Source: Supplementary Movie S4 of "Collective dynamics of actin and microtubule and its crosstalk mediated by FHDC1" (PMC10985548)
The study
The authors use TIRF microscopy, which lights only a thin layer at the cell's lower surface, to film travelling waves of cytoskeletal proteins in the cortex of rat basophilic leukemia (RBL-2H3) tumor mast cells, and ask how actin and microtubules relate to each other.

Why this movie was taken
To follow microtubules and their tips alongside a wave marker, and to help tell changes in filament length from movement in or out of the TIRF field. A live cell co-expresses GFP-EB1 (microtubule tips), mCherry-α-tubulin (microtubules) and iRFP-N-Wasp (an Arp2/3 activator, used as wave marker). No drug or knockdown is mentioned. Panels, left to right: EB1, tubulin and N-Wasp in inverted gray (darker = more signal), then the merge (EB1 green, tubulin red, N-Wasp blue). A whole-cell view (20 fps, 20× real time) and a zoomed view (10 fps, 10×) are shown in turn; 1 s per acquired frame. Clock at top left of the EB1 panel. Scale bar 10 µm.

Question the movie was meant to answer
How do microtubules and their tips behave over time, and is there any relation in place or timing to the N-Wasp signal?

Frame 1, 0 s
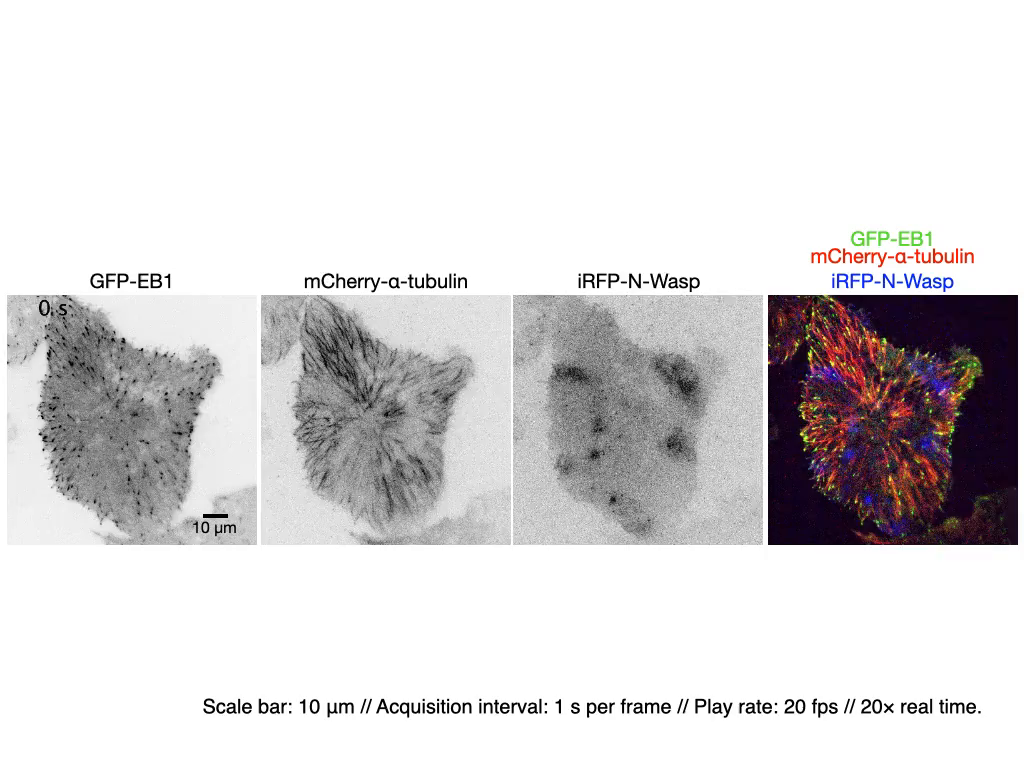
This mast cell holds its microtubules in a radial array: filaments fan out from a region near the cell centre, presumably the centrosome, toward the margin. EB1 recognises the fresh, GTP-like tubulin at a growing plus end and falls off when growth stops, so each EB1 comet marks a filament that is polymerising. N-Wasp, typically switched on at the membrane by Cdc42 and phosphoinositides, activates Arp2/3 to nucleate branched actin, so its patches report where the cortical wave machinery is engaged.

At the start, many filaments are growing: comets are scattered across the adherent surface and crowd along the margin, many capping tubulin streaks. Tubulin is strongest in bundle-like tracts running into one pointed corner. N-Wasp is already patchy, with broad patches near the margin and smaller spots further in, so the cortex is probably mid-wave, though one frame cannot show travel. Some patches lie where tubulin looks thin, but others have filaments and comets within or beside them, so no rule can be drawn yet.

The test is whether tubulin changes as N-Wasp arrives or leaves. Because TIRF sees only the bottom layer, a fading filament could be shortening or lifting away; EB1 can confirm growth, but its loss alone cannot separate these.

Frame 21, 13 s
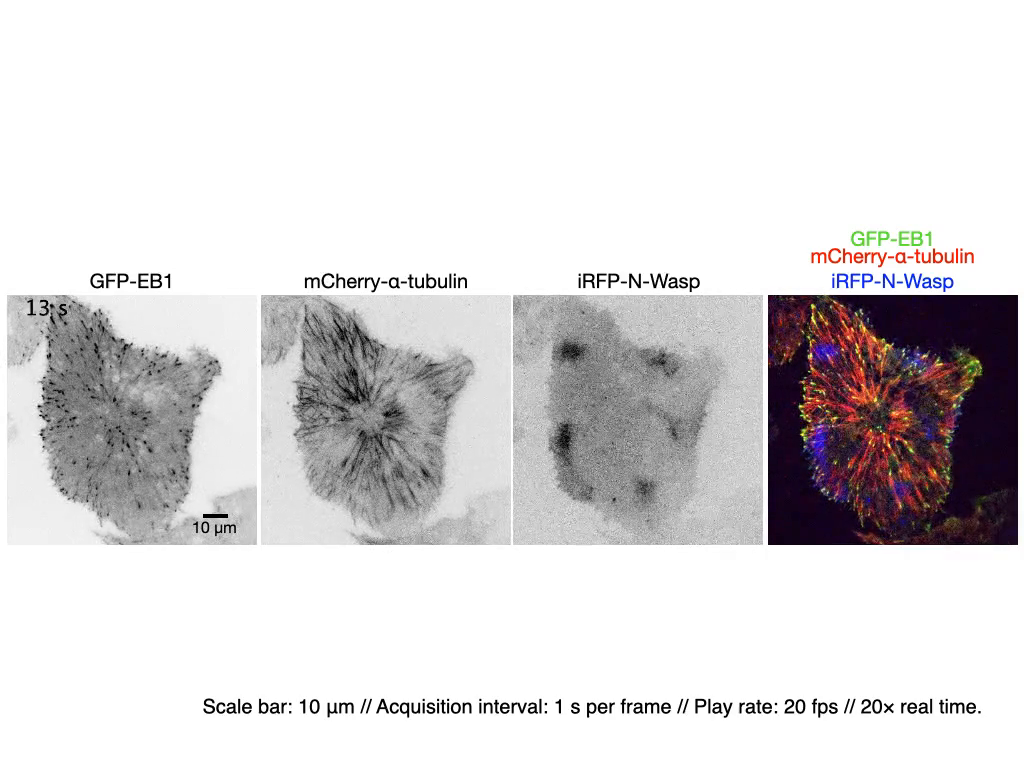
The N-Wasp machinery is travelling through the cortex, confirming the wave suspected at 0 s. Inner patches on one flank merge by about 5 s and reach the nearby margin by 13 s, moving roughly 1 µm/s. The large patch beside the pointed ear slides along the margin, joins its neighbour and fades, while new patches arise at the upper margin and lower cortex. Probably each site recruits N-Wasp, then sheds it through delayed inhibition as adjacent membrane activates.

The microtubule array keeps its radial plan, but its signal redistributes. Central tubulin sharpens into a clear aster, with more EB1 comets around it, after the inner patches leave; tubulin looks thinner under the patch now at the flank. That hints at local exclusion, though comets remain along nearby margins. Microtubules typically grow a few tenths of a µm/s, only several µm here, so filaments returning to the TIRF layer may contribute as well as polymerisation.

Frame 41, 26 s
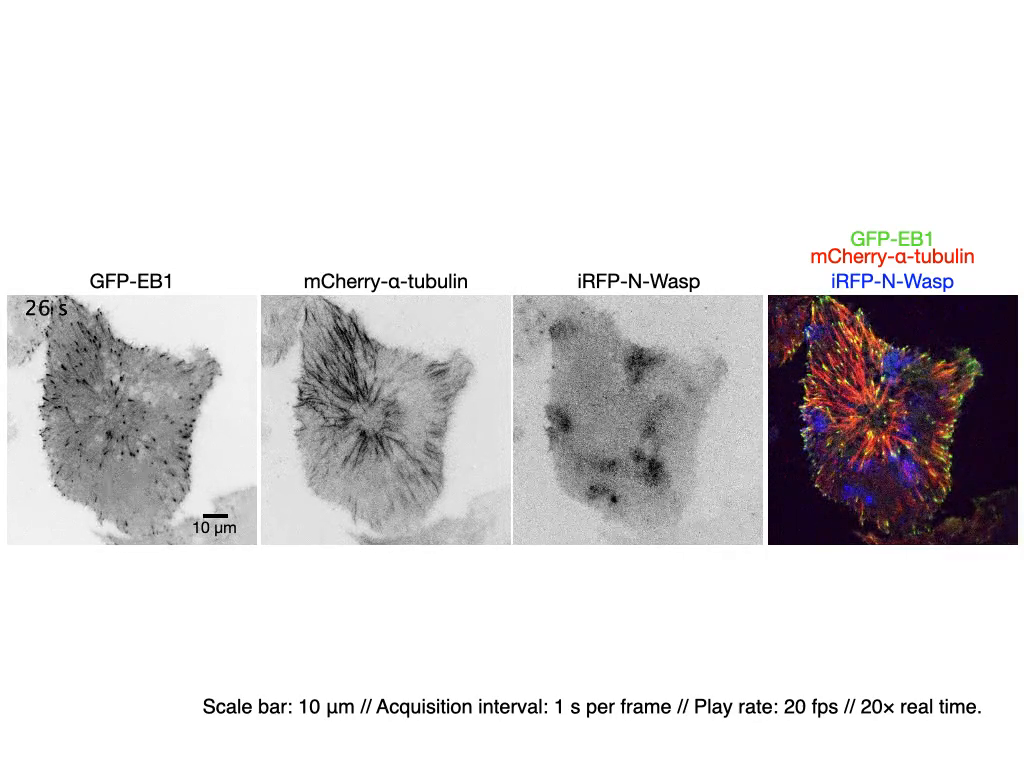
The wave machinery now sweeps the lower cortex, and the microtubule signal there thins, strengthening the case for local exclusion. N-Wasp spots near the lower margin enlarge, join into a broad band by 20-21 s, then break up by 24-26 s. Patches on the eared side also merge and fragment, while N-Wasp rises afresh at the concave upper margin.

The lower radial filaments, distinct at 13 s, are fainter by 26 s, and EB1 comets become sparse there except along the margin. The central aster and the core of the tract toward the upper pointed corner stay strong, so bleaching or a whole-cell focus shift is unlikely. The tract's outer edge is not exempt: an N-Wasp patch slides along it toward the corner, and tubulin dims a few seconds behind, already recovering where the patch left first. A second site thus shows the same order.

Arp2/3-built actin probably pushes filaments out of the thin TIRF layer or blocks their growth. Shrinkage is also possible: microtubules commonly shorten by several µm in 10 s. Losing comet and filament signal together fits either explanation. Faint streaks persist beneath the patches, so exclusion is partial, and recovery after N-Wasp leaves is the next test.

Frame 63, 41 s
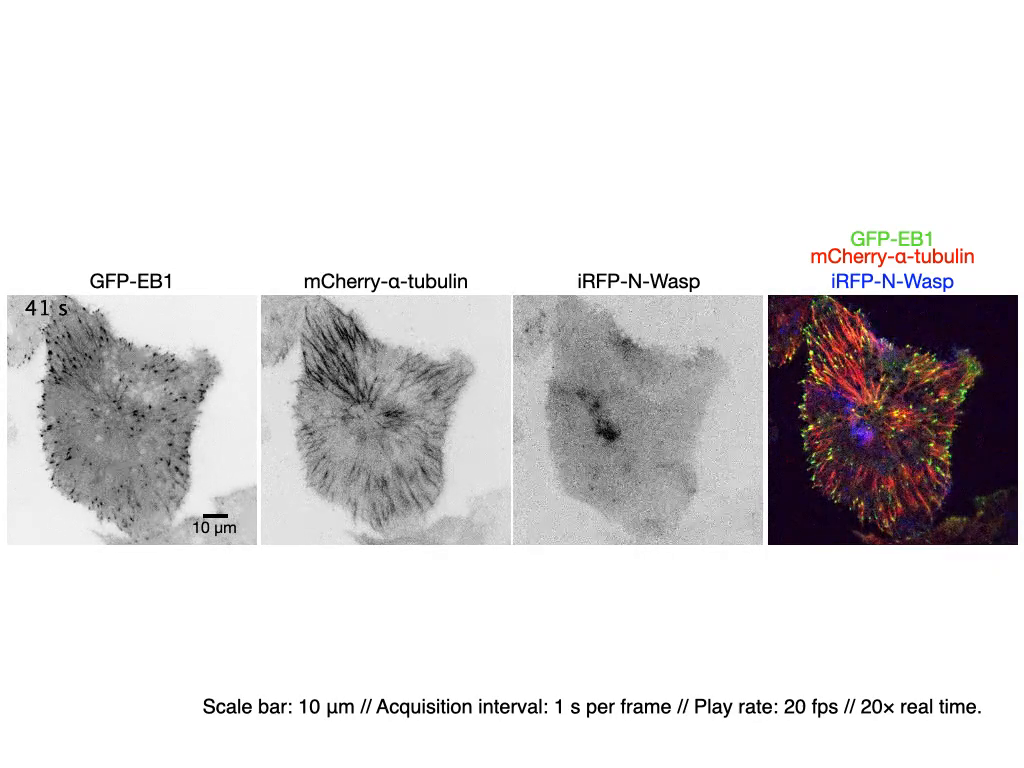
The lower cortex passes the recovery test: as N-Wasp leaves, its microtubules return. From 26 to 32 s, N-Wasp patches join into a band below the aster; the band then moves inward and shrinks to a small patch beside the aster's centre by 41 s. Behind it, radial filaments and EB1 comets reappear along the lower margin, while the aster's lower arms, strong at 26 s, fade. N-Wasp on the opposite flank also spreads inward, and the dense filaments there thin by 41 s. The core of the tract toward the upper pointed corner stays strong and its thinned outer edge recovers, so the effect is local.

N-Wasp still overlaps tubulin near the centre at 34-38 s, before most of the fading there. That lag is what one would expect if actin assembled after N-Wasp arrives does the excluding.

Many recovered filaments appear as outer segments, separated from the aster by a dim zone. Regrowth from the centre should give continuous filaments, so many were probably lifted out of the TIRF layer and have settled back. The comets show growth also contributes, and detached microtubules remain possible.

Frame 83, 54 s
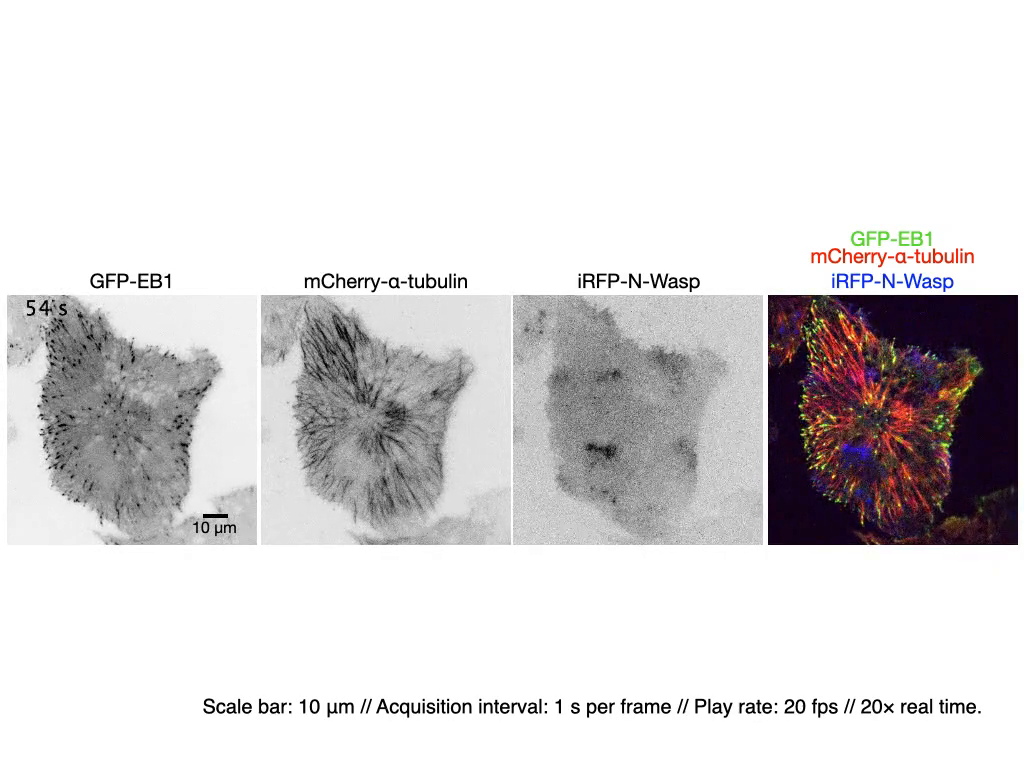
The microtubule array reconnects where N-Wasp has left and thins where it newly arrives. The patch beside the aster's centre fades, and the nearby lower arms and flank filaments return by 54 s. Toward the lower eared side, these arms now run nearly continuously into the outer segments, which weakens the idea that those segments were detached and fits filaments settling back into the TIRF layer. EB1 comets around the aster show that growth also contributes.

N-Wasp strengthens beside the ear, peaks at 48-50 s, then fades. Filaments and comets there become sparser by 54 s, repeating the exclusion with a lag of a few seconds.

A strong patch also appears about 14 µm below the old one between 42 and 45 s. That is too fast for the earlier ~1 µm/s front, so new membrane was probably activated rather than a patch carried there. Filaments had partly returned to this site by 42-44 s; they dim again from 45 s and are nearly gone by 52 s, just after N-Wasp peaks at 48 s. The gap here is therefore a second exclusion at the same place, not a remnant of the first.

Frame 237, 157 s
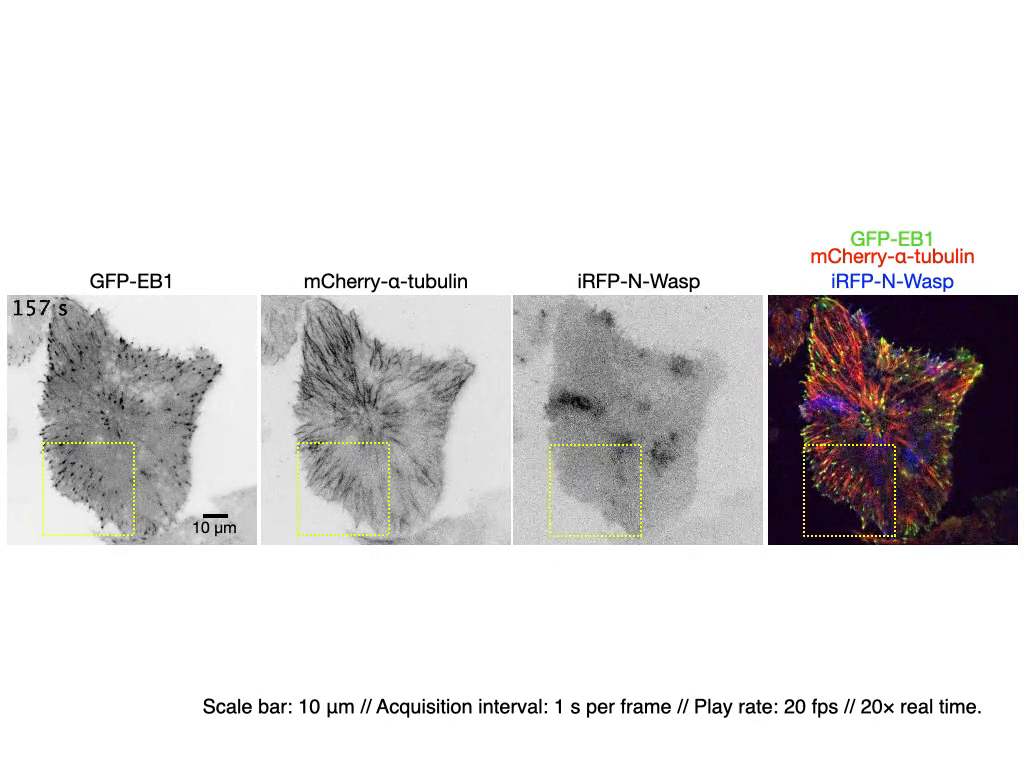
The wave machinery keeps cycling through the cortex for more than 100 s, and the lower cortex repeats the earlier sequence. A band forms along the lower margin at 68-72 s, about 48 s after the first, moves inward at roughly 1 µm/s and reaches the aster by 92-96 s. Tubulin thins at the margin by 76-80 s and beside the aster by about 100 s, when outer filaments are already returning. N-Wasp then becomes more scattered, and the lower array largely refills by 120-132 s.

N-Wasp next gathers below and beside the aster at 144-150 s and largely fades; by 157 s tubulin and comets are sparse there. The fresh, strong patch on the opposite flank still overlaps many filaments, as expected if exclusion follows recruitment, probably through actin assembly. Filaments and comets beside the ear and along the concave margin are distinct again, so the effect is reversible and not cumulative damage.

Outer filament segments near the lower flank margin persist, many with comets, across a dim zone from the aster. Shortening from plus ends would remove these outer parts first, so their middle portions have probably lifted. Severing is possible, and shortening elsewhere is not excluded.

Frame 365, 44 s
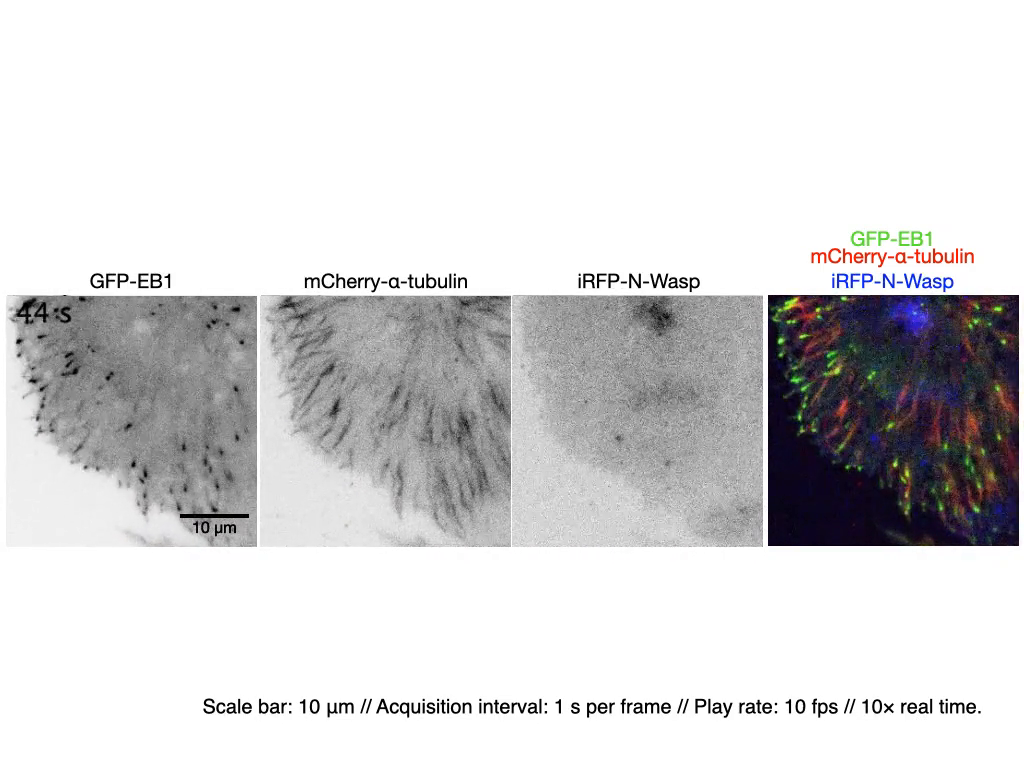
The cortex first pauses, and its microtubules fill the gaps. At 172-180 s little N-Wasp remains except at the upper margin, and the radial array spreads almost unbroken through the lower cortex. N-Wasp returns there from 180 s, and filaments begin to thin by about 188-196 s.

The clock then restarts because the zoomed view replays the earlier recovery, so it sharpens the mechanism but is not a new cycle. At 23 s the aster's lower arms are strong while filaments are sparse under the N-Wasp farther out. As N-Wasp shifts inward, those arms fade by 37 s, and outer filaments sharpen by 40-44 s: the microtubule-poor zone trails the wave.

Many recovered filaments carry EB1 at their marginward ends, so plus ends point outward and are polymerising. Comets advance only about 0.2-0.3 µm/s, or 3-4 µm in 14 s, too little to rebuild from the aster about 10 µm away. (The two views' scale bars disagree by about a quarter, so lengths are approximate.) Settling back into the TIRF layer, plus tip growth, is probable; regrowth from outer stubs remains possible.

By 44 s a faint N-Wasp band emerges well below the shrinking patch, with little signal between, supporting fresh activation.

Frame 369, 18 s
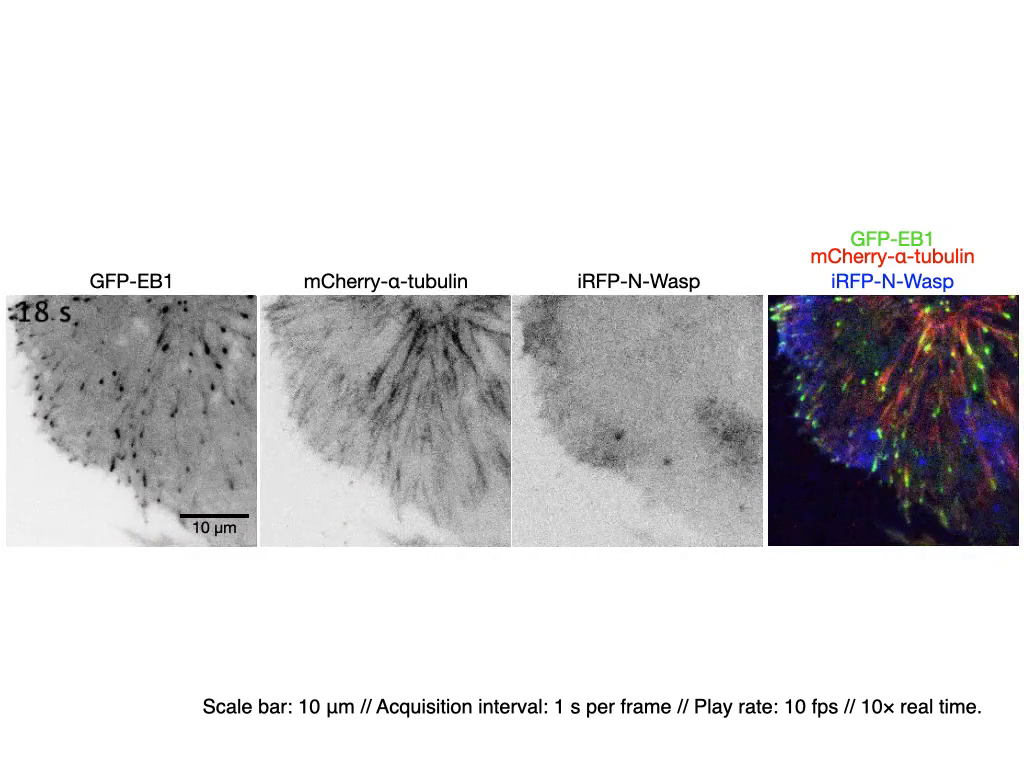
The zoomed view has looped back, so 18 s precedes 44 s and shows the opposite phase of the same wave. N-Wasp occupies the flank margin and a broad patch in the lower cortex, while the aster stands out with long, nearly continuous arms. Tubulin is faint under the marginal N-Wasp, whereas by 44 s N-Wasp lies near the centre, the inner arms are thin and the outer filaments are distinct. The lower cortical patch still overlaps filaments, so exclusion is partial.

EB1 comets persist among the marginal N-Wasp, so some plus ends still polymerise in the TIRF layer there. Other comets dot the aster's arms, so growth over 26 s (perhaps 5-8 µm) could carry some filaments outward. But growth alone cannot dim the lattice behind a tip; the inner gap at 44 s more probably reflects lifting, although severing remains possible.

Two small N-Wasp puncta hold their positions at both times, so they are probably stable structures separate from the wave.

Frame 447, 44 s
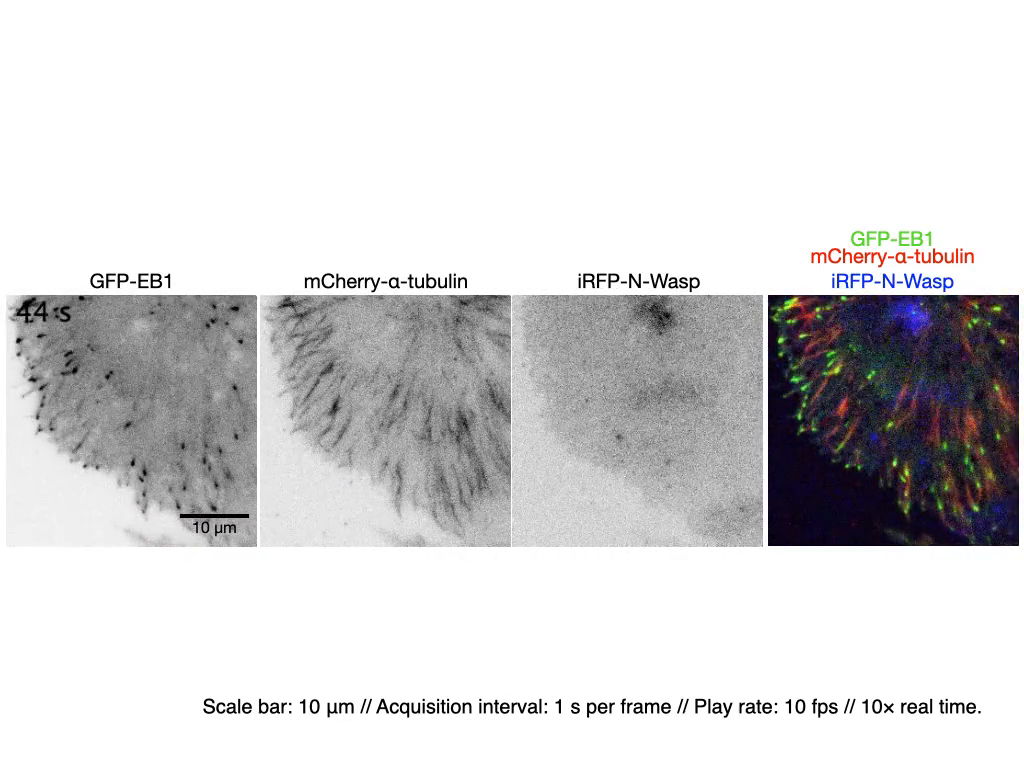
Replayed more closely, the N-Wasp wave advances inward with a microtubule-poor zone trailing it. N-Wasp joins into a broad band across the lower cortex by 22 s, forms an arc below the aster by 31 s, then slows and shrinks near the centre by 44 s. From 22 to 31 s it covers roughly 10 µm, again about 1 µm/s.

The visible part of the aster shortens from its outer ends: lower cortical filaments are mostly gone by 24-26 s, and the inner arms fade from about 28 s to a short stub by 37 s. Outer filaments return over 31-39 s, roughly 10-15 s after the band peaked there, while the inner arms are still fading. Shrinkage could explain the inward loss, but not this outside-first recovery; lifting and resettling explain both, with EB1-marked growth adding to the margin.

One N-Wasp punctum I called separate from the wave brightens at 22-27 s as the band passes, then dims, so it is probably a fixed site that still responds to the wave.

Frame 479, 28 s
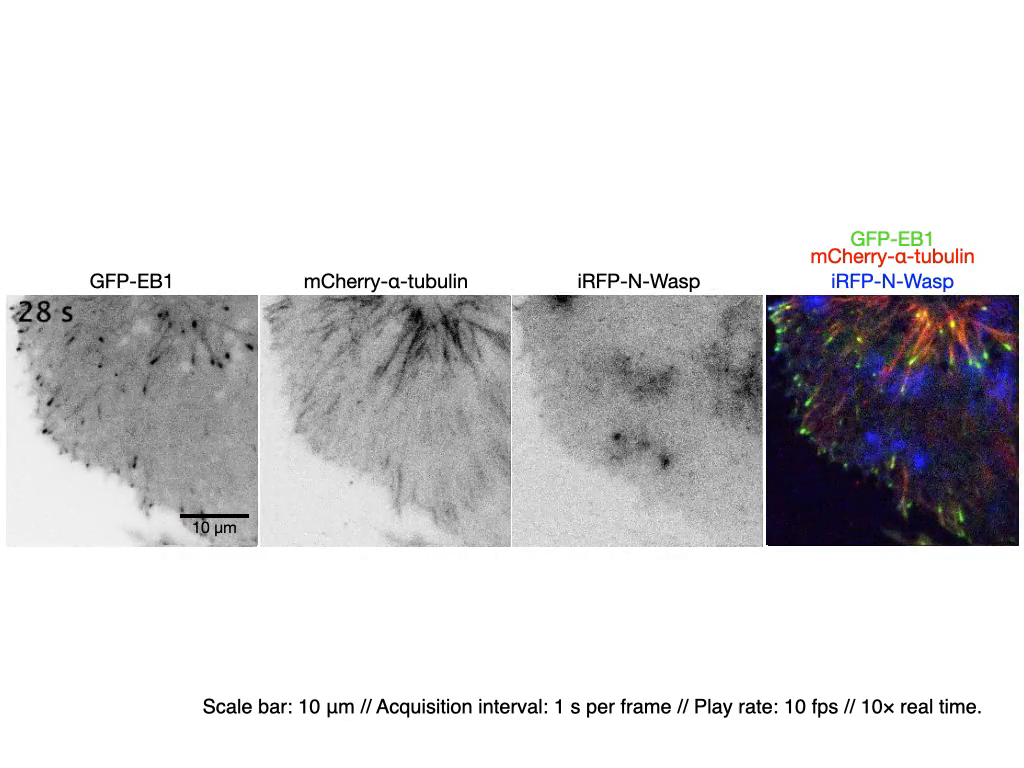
The zoomed view has looped again, now resolving the start of the exclusion: the lower cortex loses its visible microtubules within seconds of N-Wasp arriving. At 19-20 s filaments run from the aster toward the lower margin with comets along them, even where N-Wasp is gathering. As N-Wasp forms a strong band at 22 s, comets and filaments there thin, and most are gone by 24-26 s. The lag is thus only about 2-5 s.

Filaments thin over roughly 10 µm in about 5 s, faster than shortening usually proceeds. Comets also persist at the margin beyond the cleared zone, and some surviving aster arms carry EB1 at their ends near the advancing N-Wasp at 28 s. Those tips are growing, so lifting by newly assembled actin remains the likelier main cause, though some filaments may shrink too.

The bright N-Wasp puncta stay put as the band moves inward, consistent with fixed wave-responsive sites.

